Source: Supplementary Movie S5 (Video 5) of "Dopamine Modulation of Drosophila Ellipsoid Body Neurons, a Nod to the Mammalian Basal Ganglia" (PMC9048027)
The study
The authors record calcium activity in neurons of the ellipsoid body, part of the central complex of the adult Drosophila brain, in living tethered flies with the brain exposed. They stimulate the neurons with drugs, with or without dopamine applied beforehand.

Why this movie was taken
It is a representative recording from a 4-5 day old mated female with GFP-aequorin driven by R72D06-GAL4 in R5 ring neurons. GFP-aequorin emits photons when calcium rises, without excitation light. The label "R5: DA-PCT" means dopamine (DA, 100 µM), then picrotoxin (PCT, 250 µM, a GABA-A receptor blocker), which the protocol adds 10 min later. Single panel; the colour bar runs from dark blue (0) through pink to yellow (above 0.25), units not given. No structures are labelled, and there is no clock or scale bar. Data were generally integrated over 1 s; the movie's frame interval, time window and magnification are not stated.

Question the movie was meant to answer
Where and when does the calcium signal change in this preparation, and how strongly?

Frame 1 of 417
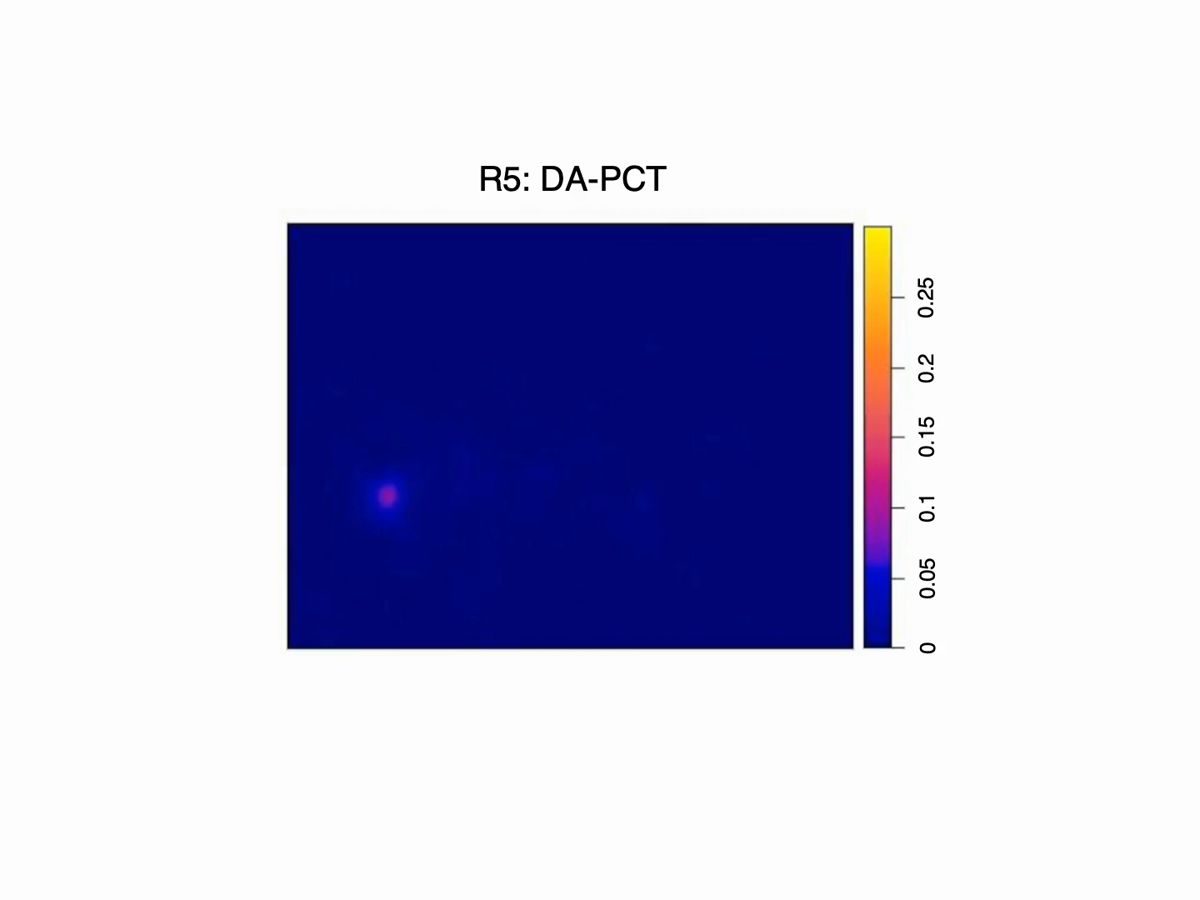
The R5 neurons are almost silent across the preparation, except for one compact site where calcium is already modestly raised. From other work, these are GABA-releasing ring neurons: on each side of the brain their cell bodies send neurites to the bulb, where they receive much of their input, and axons to the midline ellipsoid body, where they form a ring of synapses. They are linked to sleep drive. Their firing is normally held in check by GABA, which opens chloride channels such as Rdl. Picrotoxin blocks those channels, so it should release the neurons from inhibition and let calcium enter; the experiment asks how prior dopamine, acting through G-protein-coupled receptors, shapes that release.

GFP-aequorin emits only when it binds calcium, and steeply so, which means that dark regions may hold R5 processes at resting calcium. The single focus reaches roughly 0.08 to 0.1, under half of the marked scale, with a halo that is probably scattered light. Its size and off-centre position would suit a bulb or a cluster of cell bodies on one side, but nothing here settles which. Only a barely detectable glow appears elsewhere, with no ring. Whether picrotoxin has arrived is unknown, so this focus could be spontaneous activity or an early response.

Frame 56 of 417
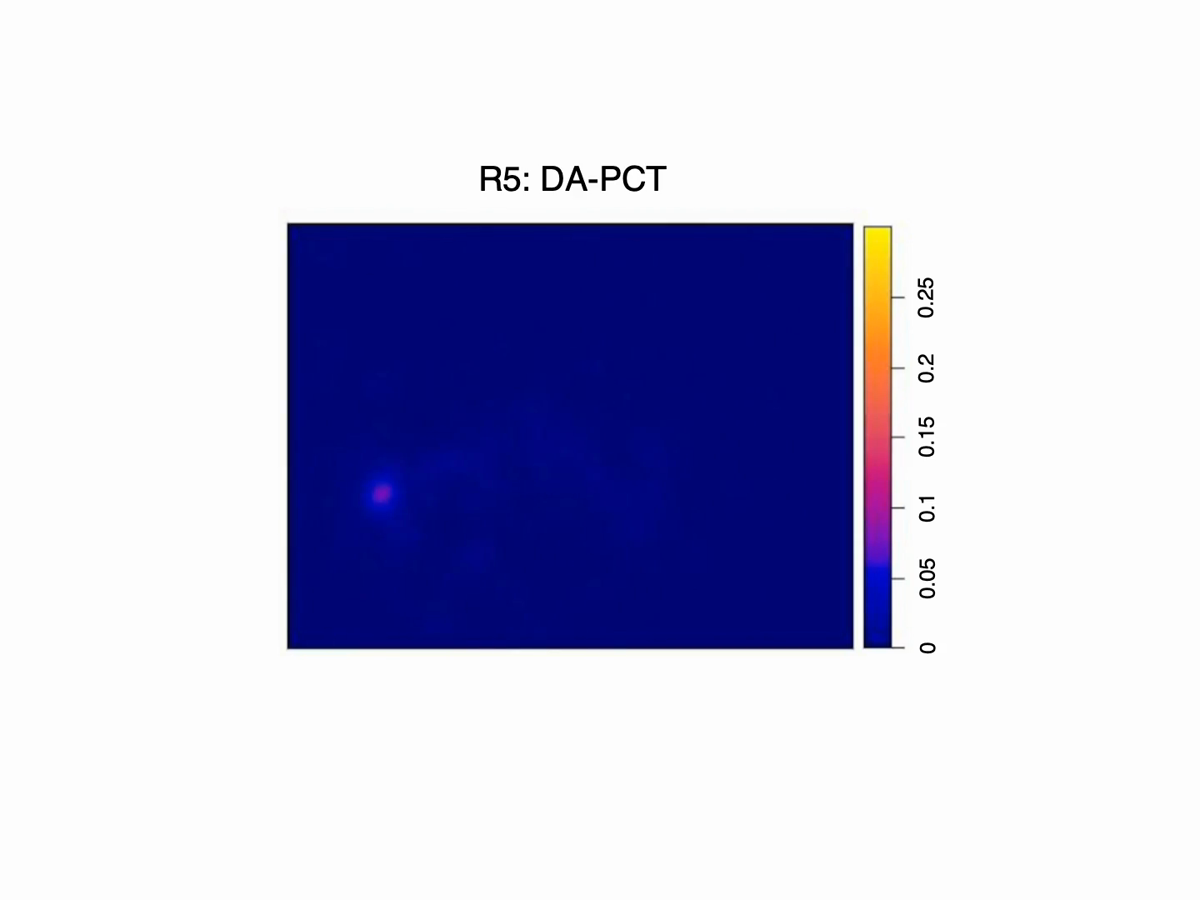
The same small group of R5 processes or cell bodies goes through a calcium rise and fall while the rest of the population stays near rest. The GFP-aequorin signal there first sinks to about 0.06, then jumps within one new image at frame 21 from about 0.07 to 0.12, holds near 0.12 through frame 45, is 0.11 to frame 50, and drops at frame 51 to about 0.065, recovering to 0.08 by frame 56. The site barely moves, so one structure is probably being driven repeatedly.

A step up, a plateau and a step down suggest a stretch of stronger firing that admits calcium through voltage-gated channels, then pumps and stores clearing it; aequorin consumption cannot explain the earlier dip and recovery. A very faint arc runs from the focus toward the midline, and a weak spot of about 0.005 recurs on the opposite side, the same distance from the midline. A mirrored pair joined to the middle by an arc would suit the two bulbs and the tract to the ellipsoid body, where R5 neurons run (PMC6278638), though paired cell-body clusters remain possible. With so little spread, this is local activity, not broad release by picrotoxin.

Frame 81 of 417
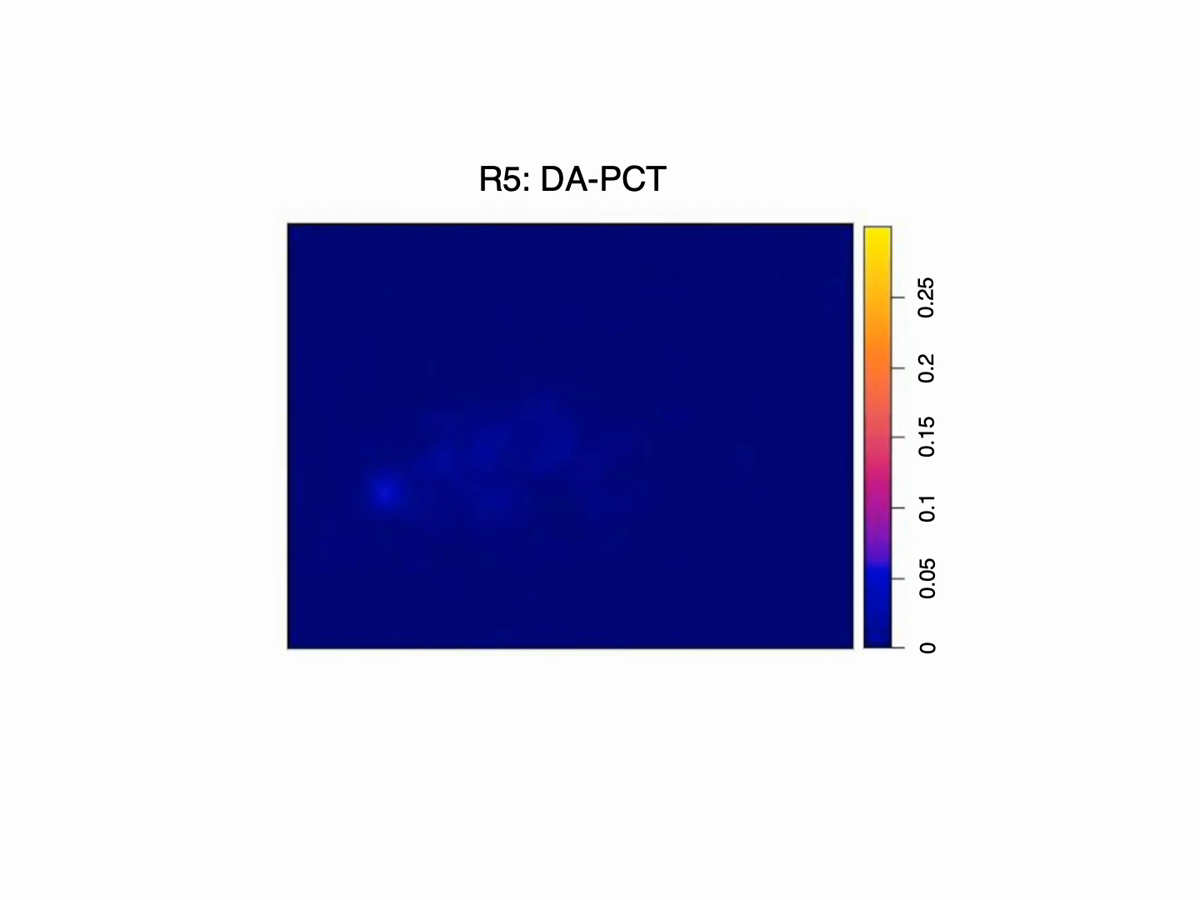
The active R5 site calcium-loads once more and then shuts down, while activity in the middle of the preparation begins to build. The lateral GFP-aequorin signal recovers from about 0.08 to 0.09 in frames 61 to 70, then halves to about 0.045 at frame 71 and stays near there. The drop probably means that firing or synaptic drive stopped and pumps cleared the calcium; gradual aequorin depletion alone would not readily give so abrupt a fall after a rebound. Each image is shown for about five frames, so the true speed is uncertain.

Between the focus and the opposite side the signal is only about 0.02 at any point, but summed over the central region it rises to more than twice its opening level by frame 81. It grows as the focus dims, so it is not scattered light. R5 axons in or near the ellipsoid body are probably starting to admit calcium. The faint far-side spot keeps returning to the same mirrored place, which supports a paired structure such as the two bulbs, although its partner stays far weaker than the focus. Broad release from inhibition is not yet visible.

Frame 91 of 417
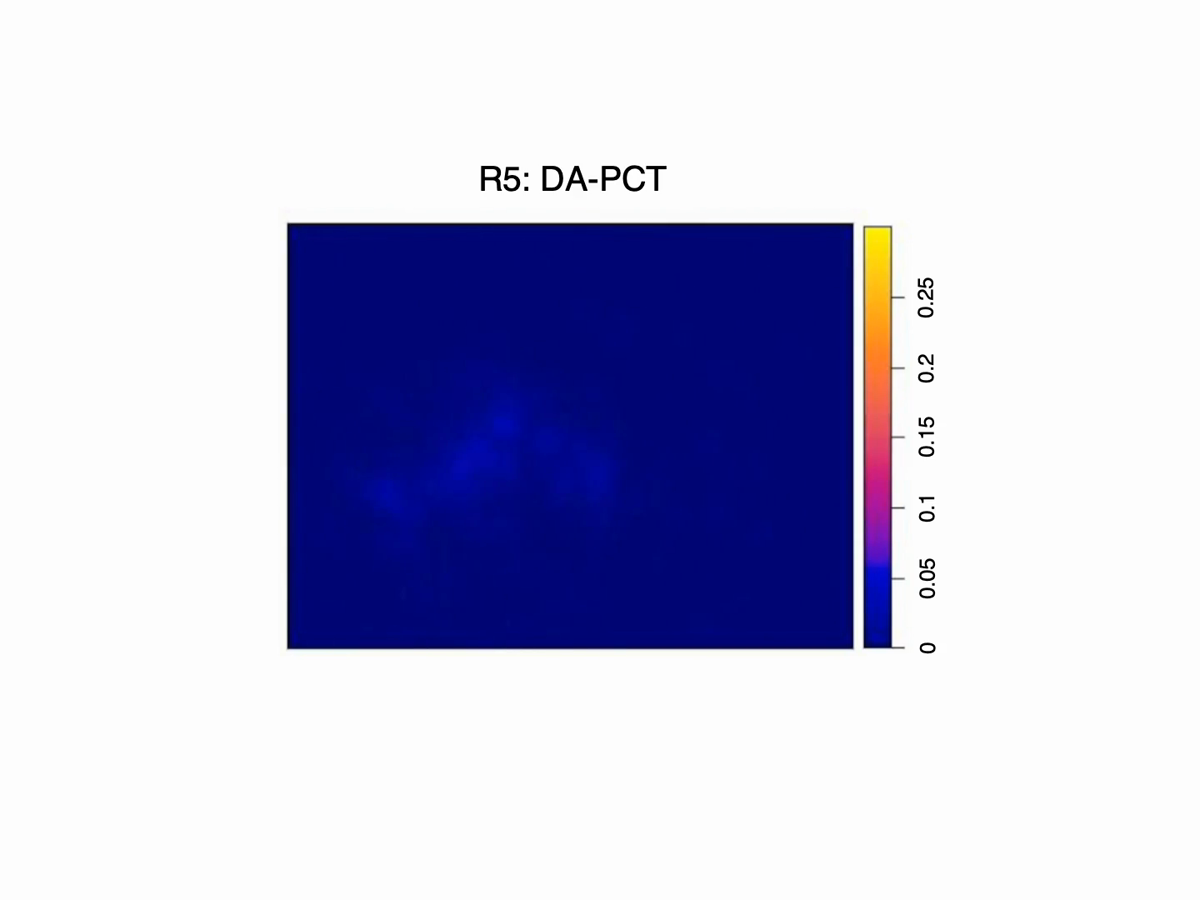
Calcium activity in the R5 population is now shifting from the lateral focus toward the middle of the preparation, though it stays very weak. The original site fades from about 0.04 to roughly 0.03, while GFP-aequorin emission in the neighbouring central region rises to a similar level. A patch nearest the focus strengthens by frame 86, and by frame 91 weak activity forms an arch, with one limb toward the focus and a fainter one on the far side.

Scattered light from a dimming focus could not brighten these patches, which strengthens the case for real central activity. The arch may be part of the ellipsoid body ring, where R5 axons from both sides converge, but a closed ring is not visible. Low-level firing or a slight loosening of inhibition could explain it. The patches' exact positions change between images, as expected when few photons are counted, so a travelling wave cannot be inferred. Strong picrotoxin release is still not evident.

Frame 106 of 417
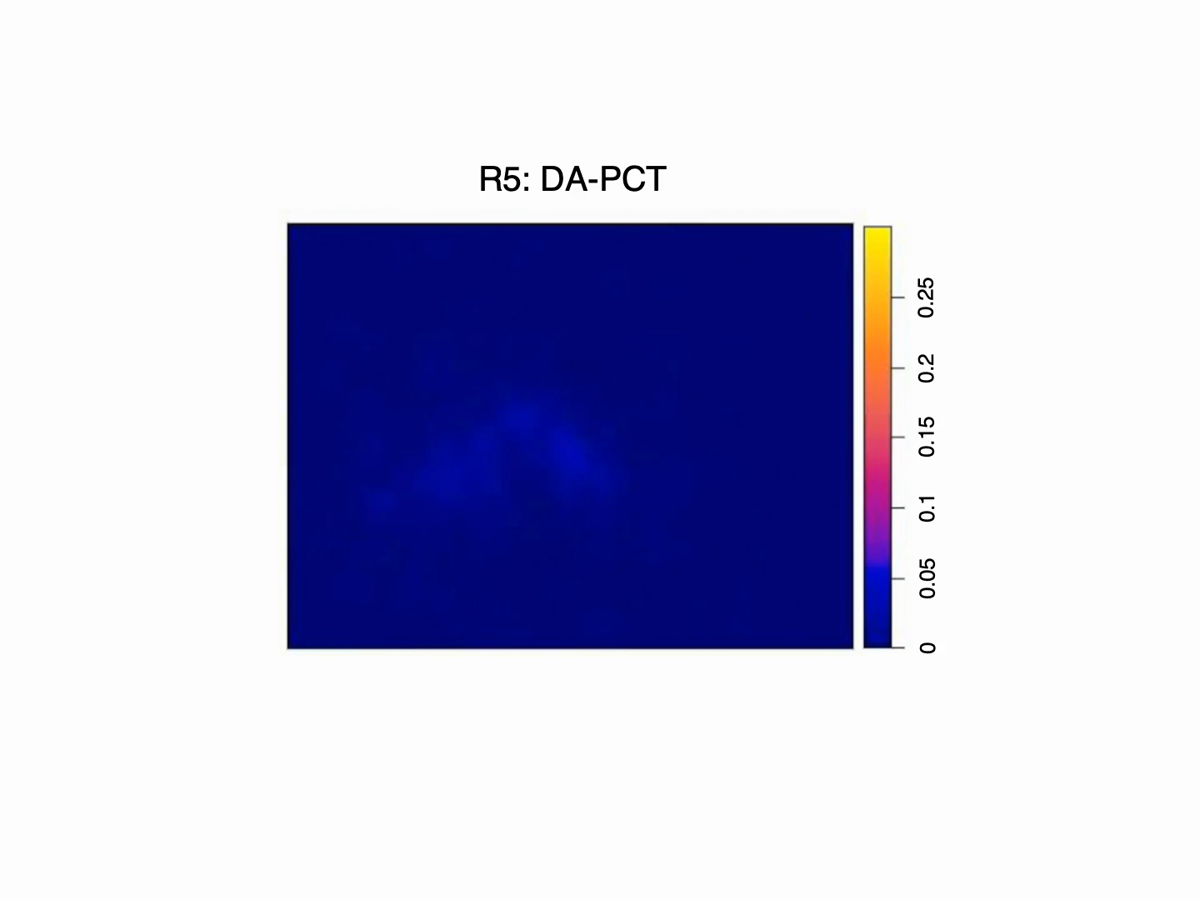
The R5 population now keeps up a sustained calcium signal in the central region while the lateral site falls quieter still, to about 0.015. No point exceeds about 0.04, yet summed over the central region GFP-aequorin emission is now roughly three and a half times its opening level, so R5 activity there has climbed to a new plateau. The arch keeps its shape around a dark centre through successive images and peaks close to the midpoint between the lateral site and its faint mirror partner, which strengthens the reading that it is part of the ellipsoid body ring, although the other side of the ring stays below detection. The limb nearer the old focus and the apex are strongest around frames 96 to 99; by frame 106 the far limb is at least as strong, at roughly 0.03 to 0.04.

In other work, a single ring neuron's axon arborises around much of the ring, so activity in both limbs does not require R5 cells on both sides to be firing. Local differences in presynaptic calcium entry could shift the balance between limbs, but so could sparse photon counts, so I would not call this a travelling wave. A slight easing of inhibition or stronger input could support the plateau; strong, bright release is still absent.

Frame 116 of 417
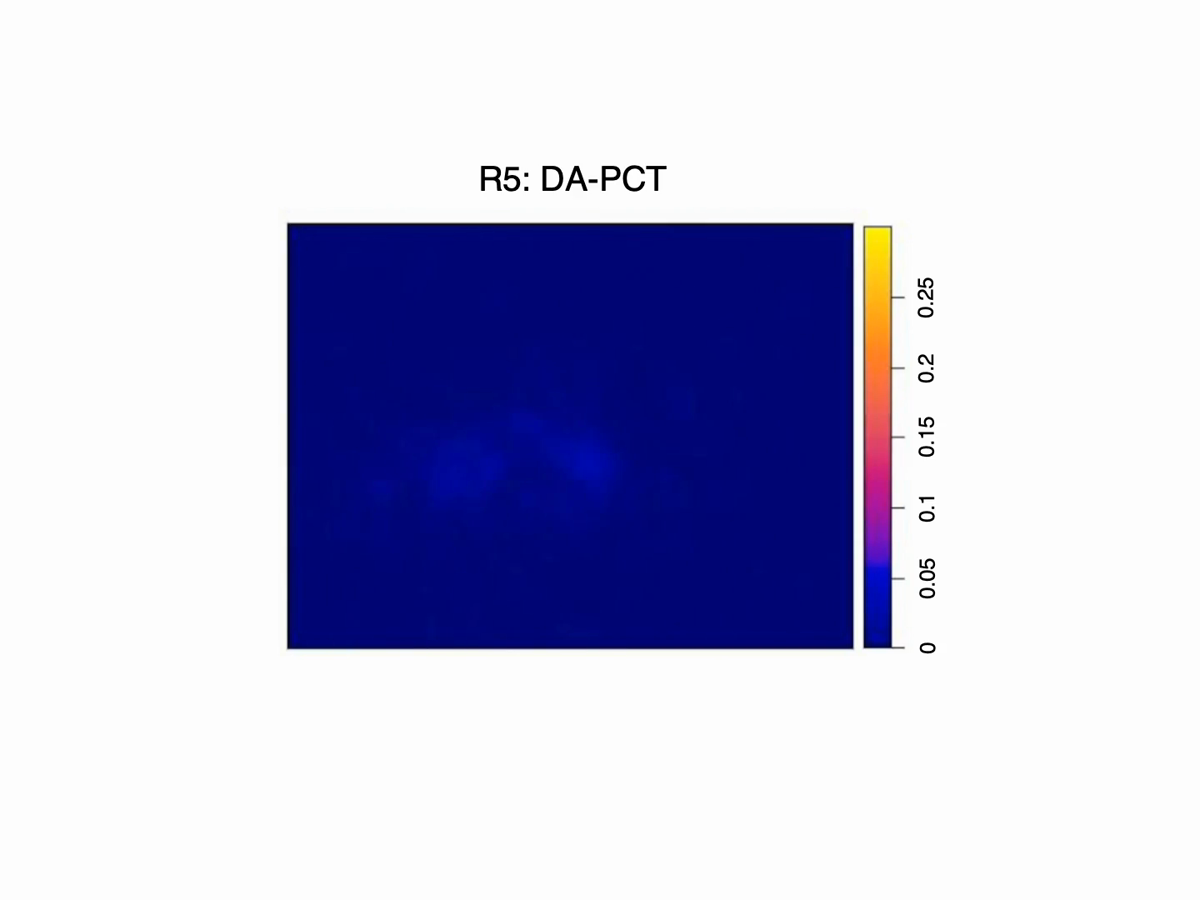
The R5 population stays in the same low-calcium state, with weak activity confined mainly to the central region and no net rise. GFP-aequorin emission remains at or below about 0.04. Its strongest patch moves from the far limb to the base of the limb nearer the old focus by frame 111, then back to the far limb by frame 116, while the apex weakens. Only about three distinct images cover this interval, so these swaps are no larger than expected from sparse photon counts and need not mean that different axons are taking turns.

What persists is the two-limbed pattern around a dimmer centre, which fits calcium entering R5 terminals in the ellipsoid body at a low rate. A trace of signal between the lower ends of the limbs at frame 116 might belong to the missing part of the ring, but it is too faint to count as closure. The lateral site remains nearly silent, at about 0.01 to 0.02, so its earlier bouts have not resumed, and strong release from inhibition is still not visible.

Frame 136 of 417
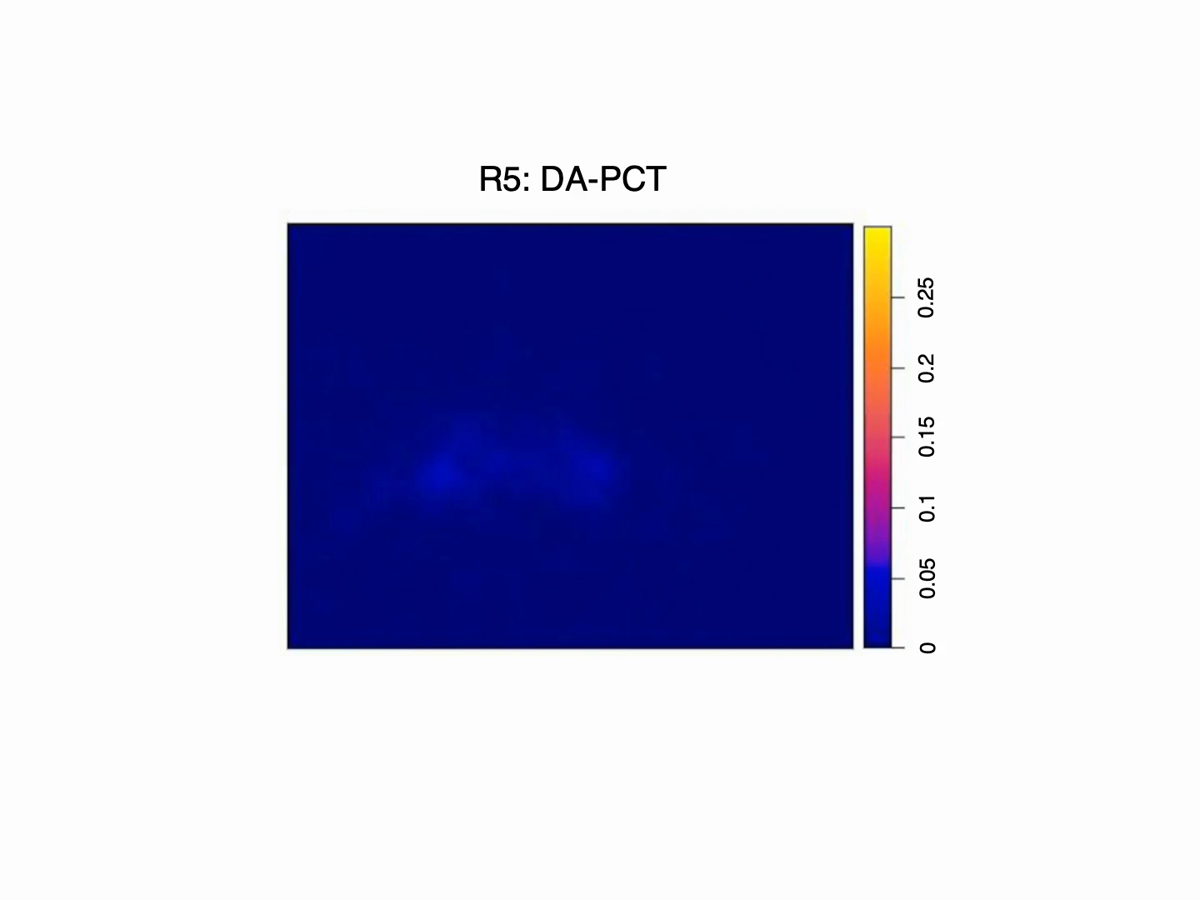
The R5 population holds its low calcium level, now shared about equally between two neighbouring central patches, with no net rise. GFP-aequorin emission stays near 0.03 to 0.04 in both. The far patch is strongest at first and the one nearer the old focus is slightly stronger by frame 136, a swap within the photon-count flicker. The lateral site reappears faintly at about 0.02 around frames 123 and 133 but does not resume its bouts.

The connection between the patches is less stable than I suggested: they are separated by a gap near frames 126 to 129 and weakly bridged again at frame 136. That weakens my earlier reading of one ring arch. The two halves of the ellipsoid body remain plausible, but paired R5 structures on either side of the midline would also fit. Their persistence suggests ongoing low-rate calcium entry at both, perhaps from basal firing. Broad release from inhibition is still not visible, and whether dopamine is restraining it cannot be judged without a comparison.

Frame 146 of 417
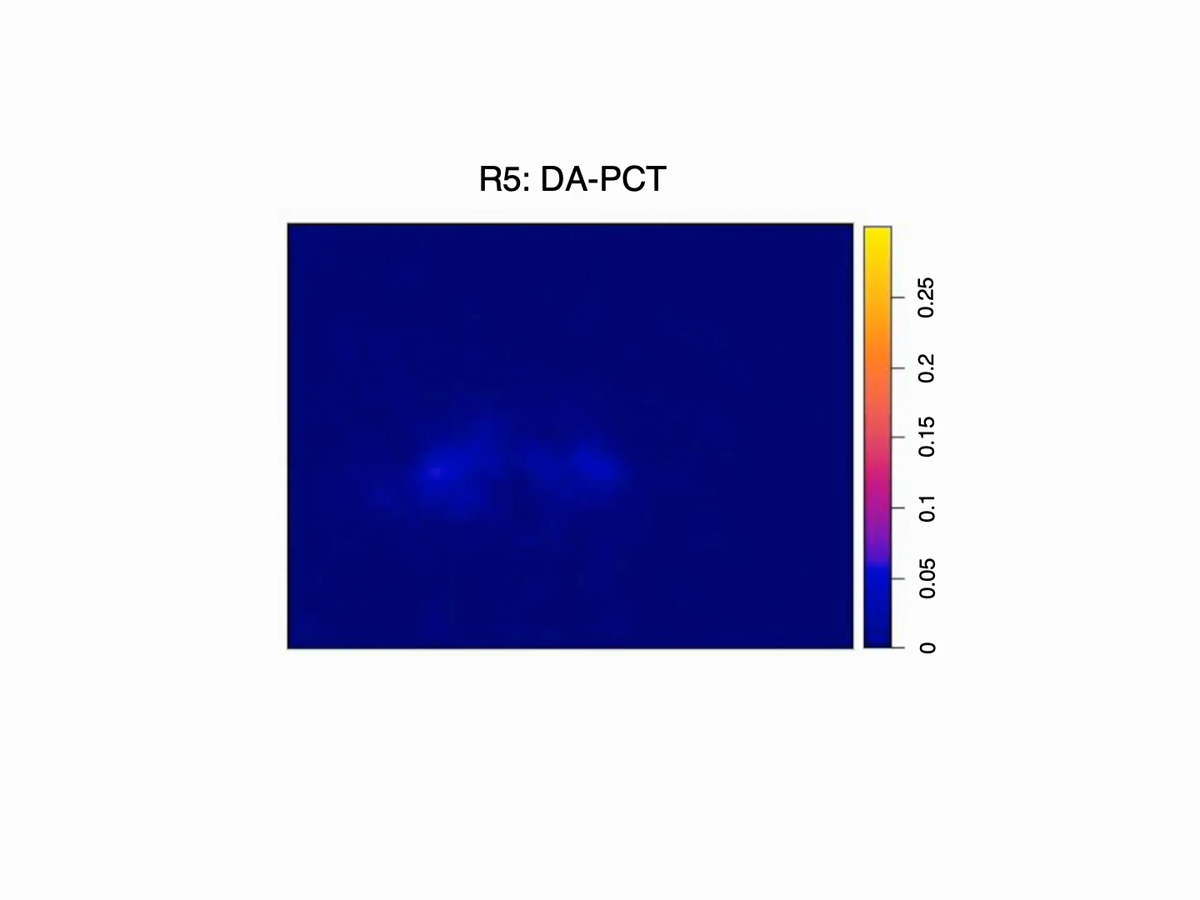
Calcium in the R5 population now edges upward in both central patches, the first hint of a net rise since activity moved there. GFP-aequorin emission in the patch nearer the old focus strengthens by frame 141 and reaches about 0.06 at one small point by frame 146, when the whole patch emits about a third more than at frame 141; the far patch rises less, to roughly 0.04. The increase rests on about two new images, so it needs to persist before it counts as a response.

Because both patches brighten, they probably share some increase in drive or loss of inhibition, letting more calcium enter through voltage-gated channels. This could be the start of picrotoxin's action, but a spontaneous fluctuation would look the same. A narrow gap still divides the patches, so the ring remains unproven. The lateral site stays near 0.015 without joining the rise.

